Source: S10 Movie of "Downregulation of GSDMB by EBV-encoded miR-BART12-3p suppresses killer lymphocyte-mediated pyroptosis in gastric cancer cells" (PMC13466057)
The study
The authors co-culture human gastric cancer cell lines, with or without EBV, with killer lymphocytes and ask whether and how the virus affects the response of the cancer cells. Cell shape is scored by eye: swelling with membrane ballooning counts as pyroptotic; other dying cells and survivors count as non-pyroptotic.

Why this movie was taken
It tests one EBV-encoded microRNA, miR-BART12-3p. AGS cells (EBV-negative human gastric adenocarcinoma line) were transfected with a synthetic mimic of it (label "AGS-B12-3p mimic"); S9 Movie is the negative-control mimic. AGS cells were pre-stained with calcein AM (green, a dye held in cells with intact membranes). The NK cells (NK-92MI line, label "NK") are unstained and appear grey in the transmitted-light image. The stated effector-to-target ratio is 4. Single panel, green over grey. One image every 5 min; printed clock runs from 0 to about 3 h 55 min. Scale bar 25 µm.

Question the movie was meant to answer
What happens to mimic-transfected AGS cells during co-culture with NK cells, and if any die, when and with what change of shape?

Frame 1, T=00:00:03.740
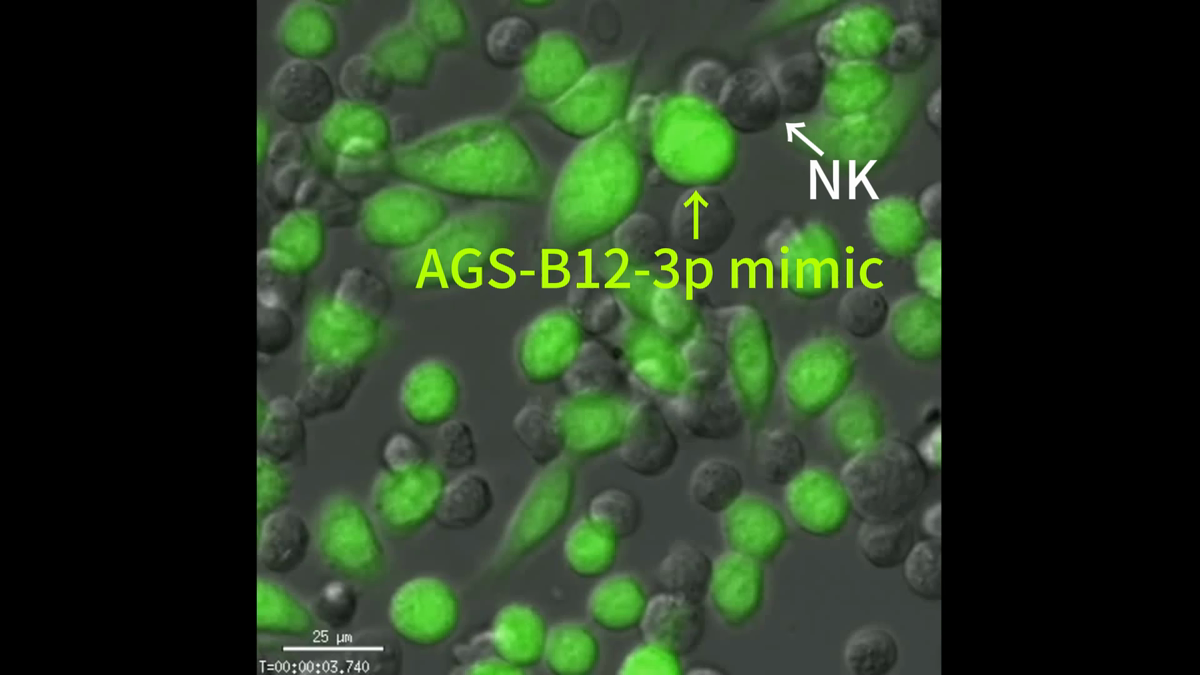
The AGS cells enter the recording largely alive, with NK cells already against many of them, so co-culture began before the clock did. NK-92MI cells are known to kill by forming a synapse and releasing perforin, which lets granzymes into the target. Depending on the target's own machinery, granzymes and caspases can dismantle it by apoptosis, with shrinkage and blebbing, or cleave a gasdermin, whose pores let in water and balloon the membrane. A microRNA mimic loads into Argonaute and represses matching mRNAs, so miR-BART12-3p could shift whether or how AGS cells die; this movie alone cannot name its target.

Nearly all AGS cells hold calcein, showing active esterases and intact membranes. Some are spindle-shaped and attached, but many are round, probably because they are incompletely spread or loosely attached; rounding alone is not death. Unstained NK cells touch many targets singly or in clusters, yet contact does not prove a lytic synapse. Locally, NK cells look nearer one per AGS cell than four. No clear ballooning is visible among the stained cells. One large, granular unstained cell could be a dye-depleted, swollen AGS cell or an enlarged NK cell. Calcein loss will report membrane failure; shape must distinguish its route.

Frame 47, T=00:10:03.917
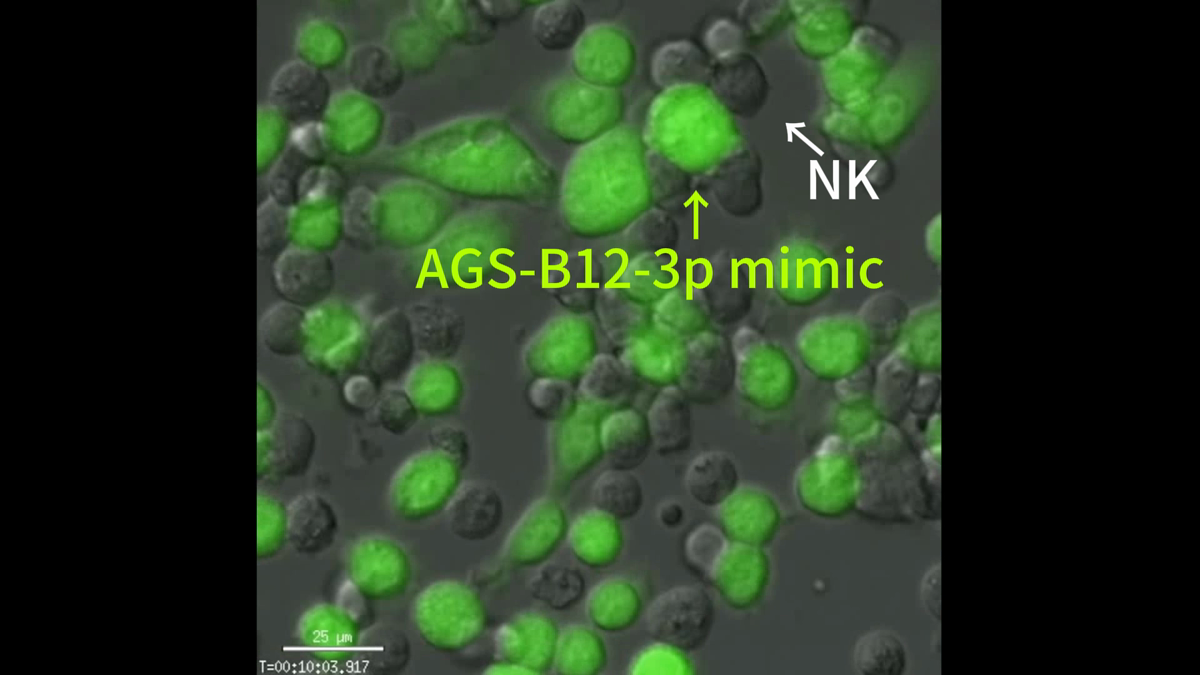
NK cells are searching and gathering on targets, but the AGS cells are still resisting or have not yet been lethally hit. In ten minutes the labelled AGS cell goes from NK contact mainly along one side to NK cells on opposite sides, one of them elongated against it. Such shape change suits active crawling and adhesion, but does not show granule release. The target's surface and calcein look more uneven, yet it keeps most of its dye and has not ballooned, so its membrane still holds.

Several attached AGS cells shorten or round up: the pair near the labelled cell lose their tapered ends, and a spindle-shaped cell in the central cluster appears to become round between five and ten minutes. Actomyosin contraction and weakened adhesion probably drive this; an early response to NK attack is possible, but so is simple detachment. The large granular unstained cell has given way to an irregular granular mass, which could be a collapsed cell or clustered NK cells.

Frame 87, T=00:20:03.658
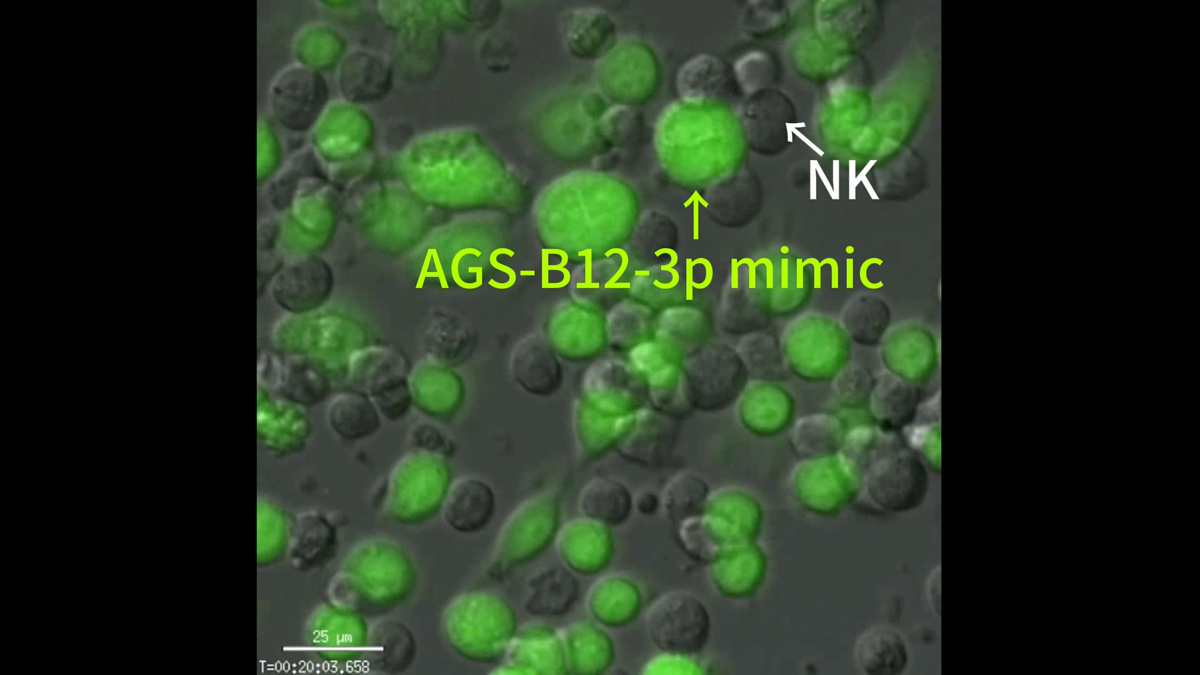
The first AGS cell is now visibly dying, by fragmentation with its membrane still sealed. At the left edge, a cell only partly in view is a packed cluster of small lobes by 15 min and stays calcein-bright at 20 min, with NK cells nearby. Caspase-driven contraction and blebbing, as in apoptosis, would do this, though its onset was not seen. Just above it, a compact, patchy AGS cell under NK attack becomes broader and about a third dimmer by 15 min, and stays so at 20 min. Pores leaking calcein and letting in water would fit, but flattening or a focus change could mimic it and no clear balloon is visible.

Dye also appears in a neighbour. A round unstained cell, probably NK, lying against the AGS cell above the labelled one, abruptly becomes faintly calcein-positive between 15 and 20 min, as that AGS cell loses about a fifth of its signal. Both stay round, so transfer through a junction, membrane nibbling or uptake of leaked dye are all possible.

The labelled cell stays round and calcein-bright with several NK cells attached. Its large neighbour rounds up and the big spindle cell draws in its tail, probably through actomyosin contraction and loss of adhesion. The earlier granular mass now resolves into rounded unstained cells, favouring clustered NK cells.

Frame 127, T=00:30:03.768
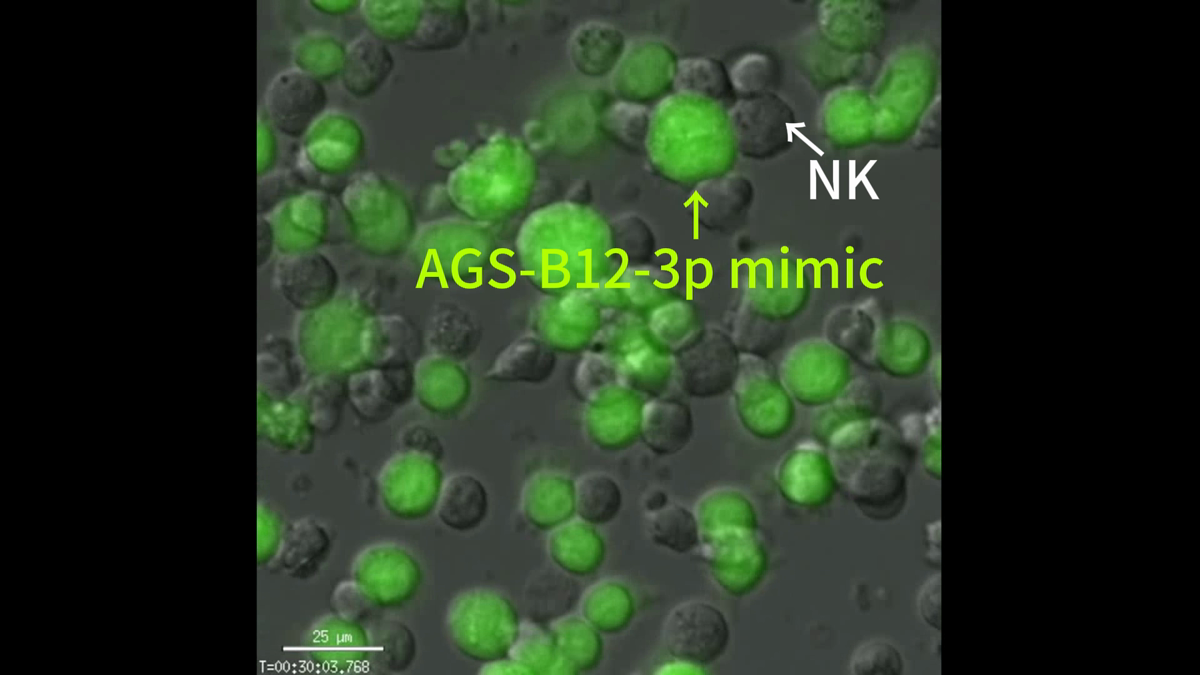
An AGS cell whose whole course can be followed now starts to die, again by contraction and blebbing, not ballooning. The large spindle-shaped cell loses its remaining tail and rounds by 25 min, then by 30 min is compact, with small, dimmer blebs clustered along one margin. Its body stays calcein-bright, so its membrane has not grossly failed. Caspase-driven actomyosin contraction, as in early apoptosis, would explain this, though retraction during detachment can also bleb. Its earlier tail withdrawal may therefore have been the start of injury, but no NK cell is clearly attached to it, so the trigger is uncertain.

The dim lytic candidate at the left becomes rounder and more even but not clearly larger or dimmer, leaving swelling unproven. At the upper right, a small AGS cell beside an NK cell loses about a quarter of its calcein by 25 min without blebbing, then blurs; leakage or flattening could do this. The labelled cell still holds its dye despite persistent NK contact. Other spindle cells also round without blebs, so rounding alone remains ambiguous. Near the central cluster, an unstained cell draws out a point, probably an NK cell polarising to crawl.

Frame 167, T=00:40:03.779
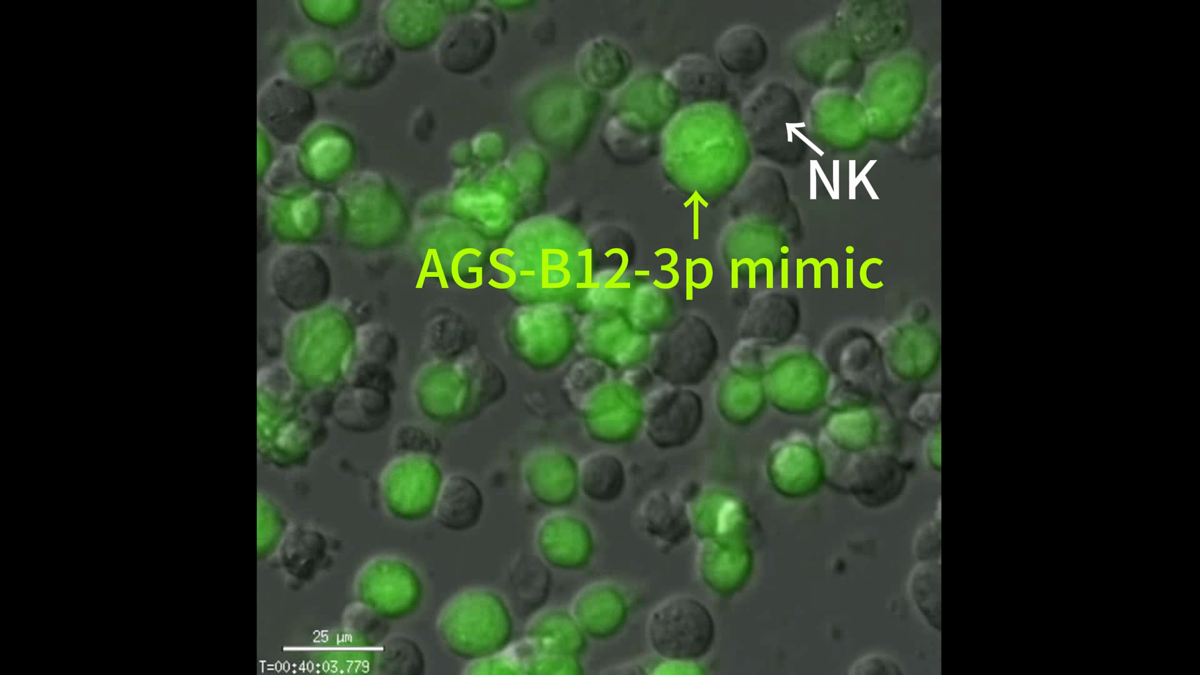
The former spindle-shaped AGS cell is breaking up rather than ballooning. Its blebs enlarge by 35 min, and by 40 min it is a cluster of rounded lobes around a shrunken bright core. The lobes keep calcein, so their membranes are still largely sealed. This strengthens the apoptosis reading, probably with caspases driving contraction and loosening the cortex from the membrane, and makes simple detachment unlikely. The AGS cell at the left edge also remains in calcein-holding lobes.

The dim lytic candidate is now oval and brighter than at 20 min. A permeabilised cell should not regain calcein, so focus or flattening probably explains the earlier dimming. The small AGS cell at the upper right is fainter still, at under half its 20 min signal, without blebs, so it is now the better leak candidate, although it is thinly spread.

NK cells keep searching. The pointed one retracts its point and moves in that direction onto a round AGS cell, so the point was probably a leading protrusion. The labelled AGS cell stays round and bright despite contact. In the lower pair, one AGS cell develops a bright, uneven patch beside an NK cell, possibly early injury or overlap.

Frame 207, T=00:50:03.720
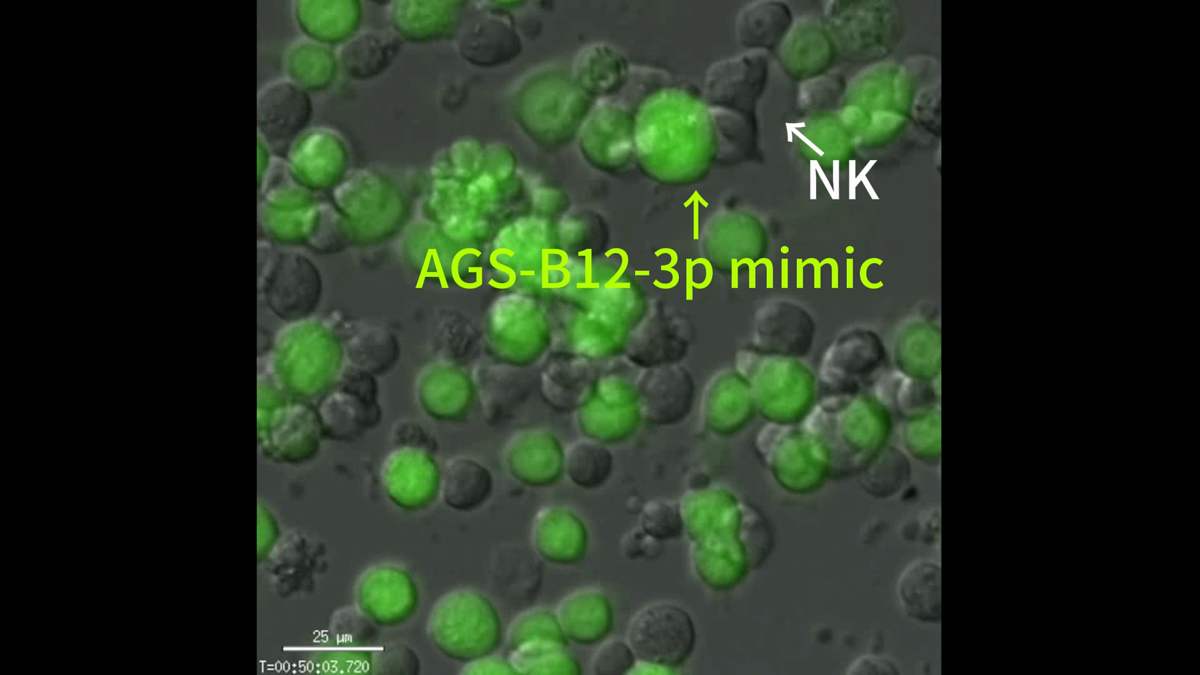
A second AGS cell that can be followed from the start is now entering contraction and blebbing, again without ballooning. The large round cell beside the first dying cell was smooth at 40 min. By 45 min it is smaller and crowned with blebs, and by 50 min it is compact and lobed. An NK cell lay against the side where some lobes emerge, so a lytic hit is plausible, though granule release is not visible. The abrupt change within one five-minute interval fits caspases activating actomyosin contraction.

The first cell divides into many smaller lobes that still hold calcein, as expected of apoptotic bodies that stay sealed. Pyroptotic pores would more likely swell the cell and drain the dye. The faint upper-right AGS cell rounds up smooth but stays dim, so flattening alone no longer explains its loss of signal; a partial leak followed by membrane repair is possible.

The labelled cell becomes slightly oval but stays bright, with NK cells still attached. The lower pair loses its bright patch without blebbing, favouring overlap over injury. At the lower left, a rough unstained cell becomes knobbly, possibly a dying NK cell, so not all deaths need be targets.

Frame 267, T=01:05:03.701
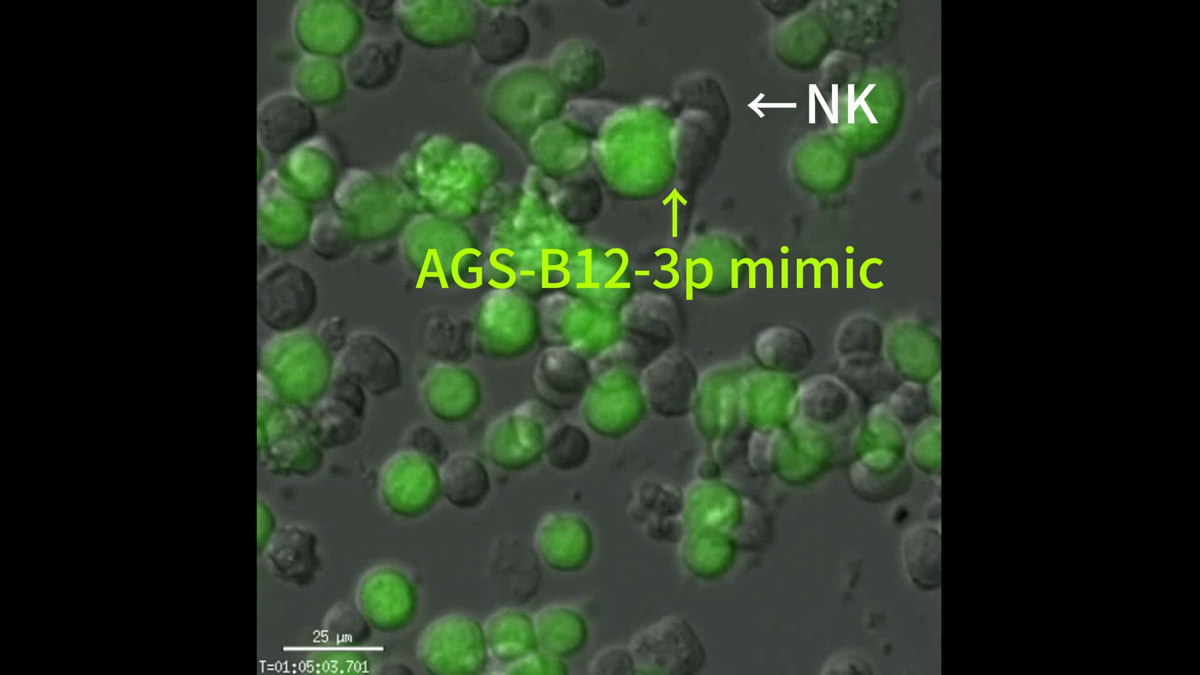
The second dying AGS cell moves from early blebbing into fragmentation, repeating the first cell's course. By 55 min its compact body has broken into many small lobes, and by 65 min it is a broad, irregular mass of fine lobes, most still holding calcein. Caspases probably drive this by activating actomyosin contraction and weakening the cortex. The first cell's lobes draw closer together, with some dimmer ones at its edge, so a few may be starting to leak, as late apoptotic bodies do without phagocytes to clear them. The AGS cell at the left edge, in lobes since 15 min, becomes a coarser and patchier mass, probably as its fragments pack together and some lose dye.

NK cells keep working around the labelled AGS cell: one draws out a thin tail, rounds beneath it, then elongates along its side. The contact face flattens, as in firm adhesion or a synapse, but calcein stays high without blebbing or ballooning. The knobbly unstained cell at the lower left becomes more compact, strengthening the case that it is dying.

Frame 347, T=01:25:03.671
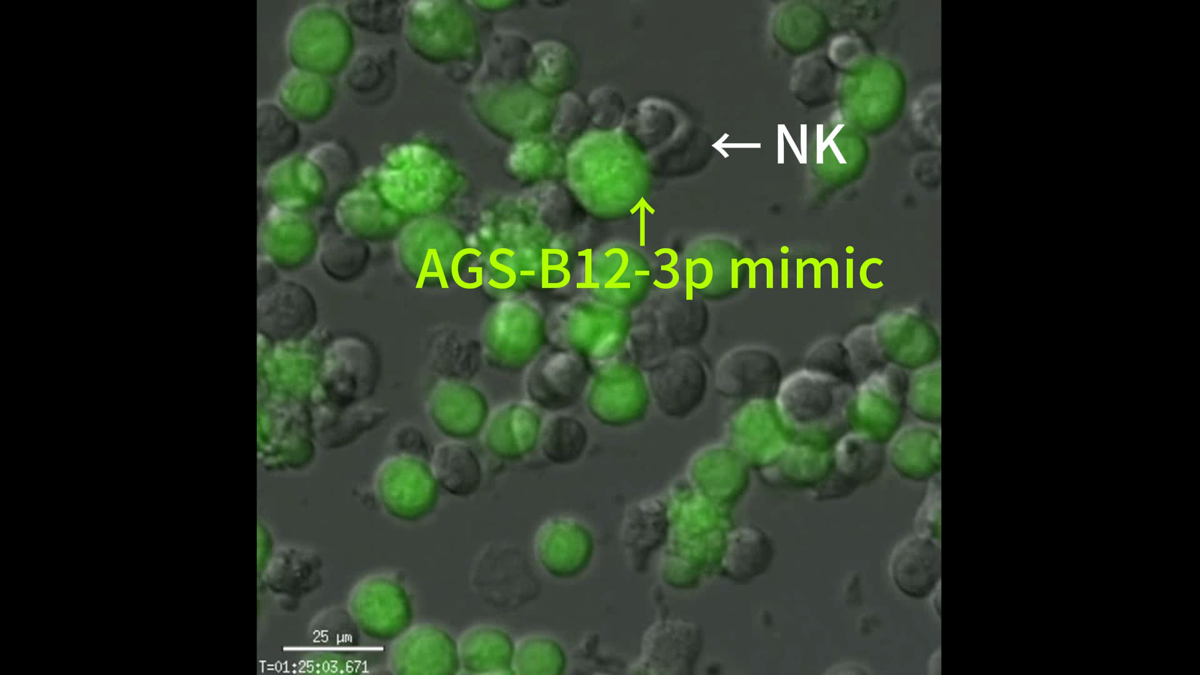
AGS killing is spreading, still by contraction and blebbing while most dye is retained. The small AGS cell touching the labelled one, with NK cells against it, is smooth at 65 min, blebbed by 70 min and a shrunken bright remnant by 85 min. At the left, the large AGS cell once suspected of lysis is still smooth and stained at 70 min beside NK cells, then breaks into lobes by 75 min; its early dimming had therefore not been lysis. In the lower pair, one cell blebs by 75 min and much of the pair is lobed by 85 min. Such abrupt onset after long contact suggests caspases crossing a threshold, probably after granzyme delivery.

The first dying cell's lobes pack into a granular ball that keeps calcein, whereas the second's dim, some appearing nearly empty, as in secondary membrane failure after apoptosis; ballooning did not precede this loss.

The labelled AGS cell remains round and bright. Its NK partner retracts its tail, leaving small beads, and rounds up; contact persists without visible killing.

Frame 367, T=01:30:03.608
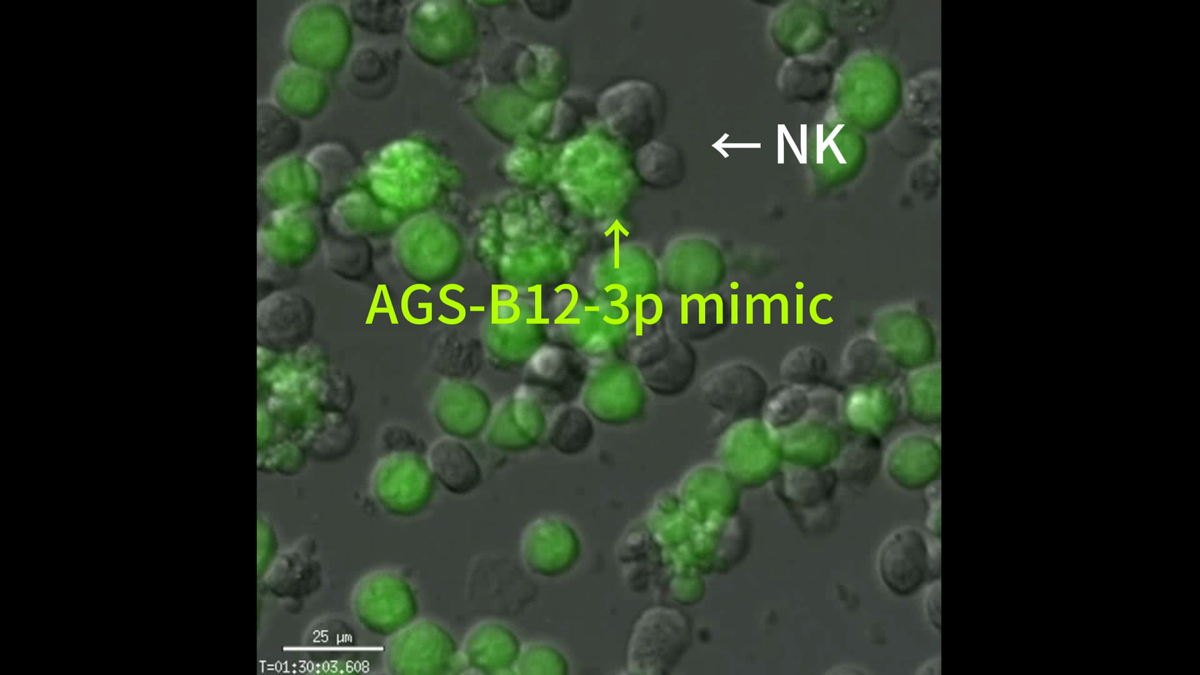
The labelled AGS cell, which held out through at least 85 minutes of NK contact, now starts to die, again by contraction and blebbing. Within one five-minute interval its smooth round surface becomes knobbly all over and its calcein breaks into bright lobes and darker gaps, with no swelling beyond its former outline. It keeps most of its dye, so its membrane is still largely sealed, which argues against wide gasdermin pores at this stage. The long delay and sudden onset fit granzyme signals building until caspases fire and drive actomyosin contraction, although the lethal hit itself is not visible and could have come late.

The NK cells on its right flank rearrange into a larger cell above and a small round one beside it, both looking intact and still close to the target.

In the second dying cell, more lobes are nearly empty while part of the body stays bright, so its fragments are probably failing one by one. Its round neighbours stay smooth and stained, so death remains cell by cell.

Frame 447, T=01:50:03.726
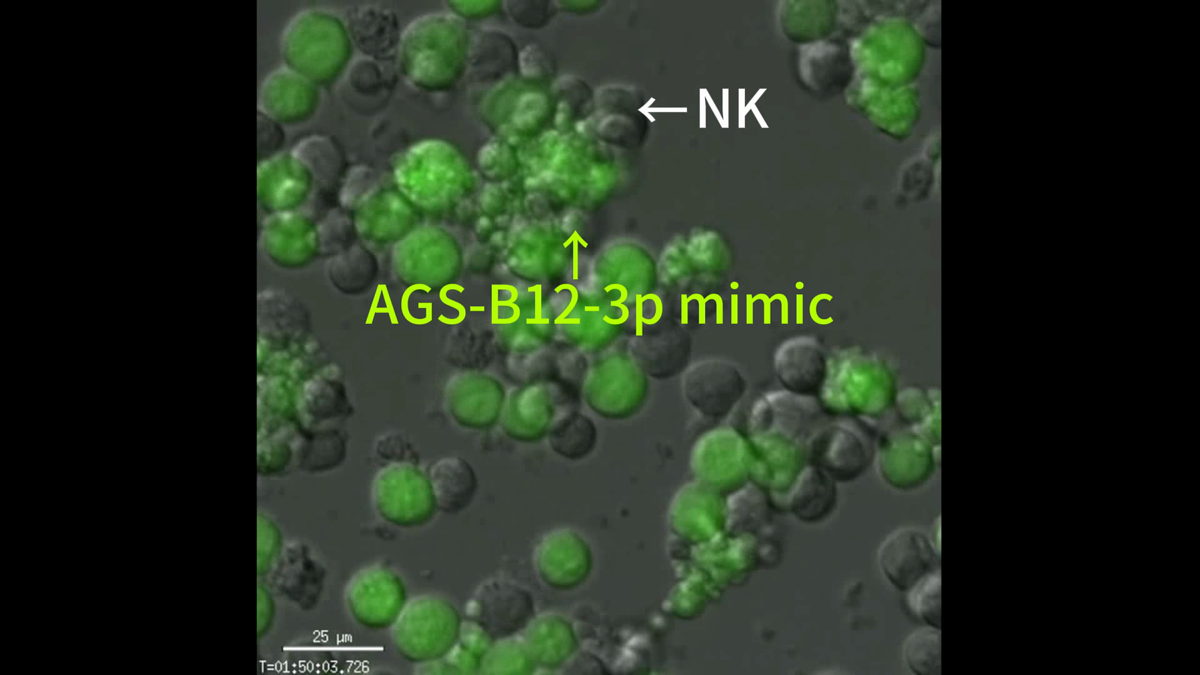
AGS killing accelerates and keeps the same form: contraction, blebbing and fragmentation, without ballooning. The labelled cell goes from a knobbly ball to a loose cluster of lobes by 110 min, pressed against the second dying cell's debris. Many lobes keep calcein, so its early blebbing led to sealed fragments, as apoptosis would predict, with NK cells still alongside.

Two more AGS cells, the right-hand one of the smooth round pair just below and a tapered one at the upper right, become blebbed by 95 min, then shrink or break into lobes. Another, among NK cells at the right, is blebbed by 105 min. At the lower left, an NK cell wedges between smooth AGS cells at 95 min, and one is lobed by 110 min. If that contact was the trigger, the lag was far shorter than the labelled cell's, probably reflecting differences in granzyme dose or target resistance.

The lower pair's debris stretches into a trail of lobes, perhaps pulled by neighbouring cells. Several stained neighbours remain smooth.

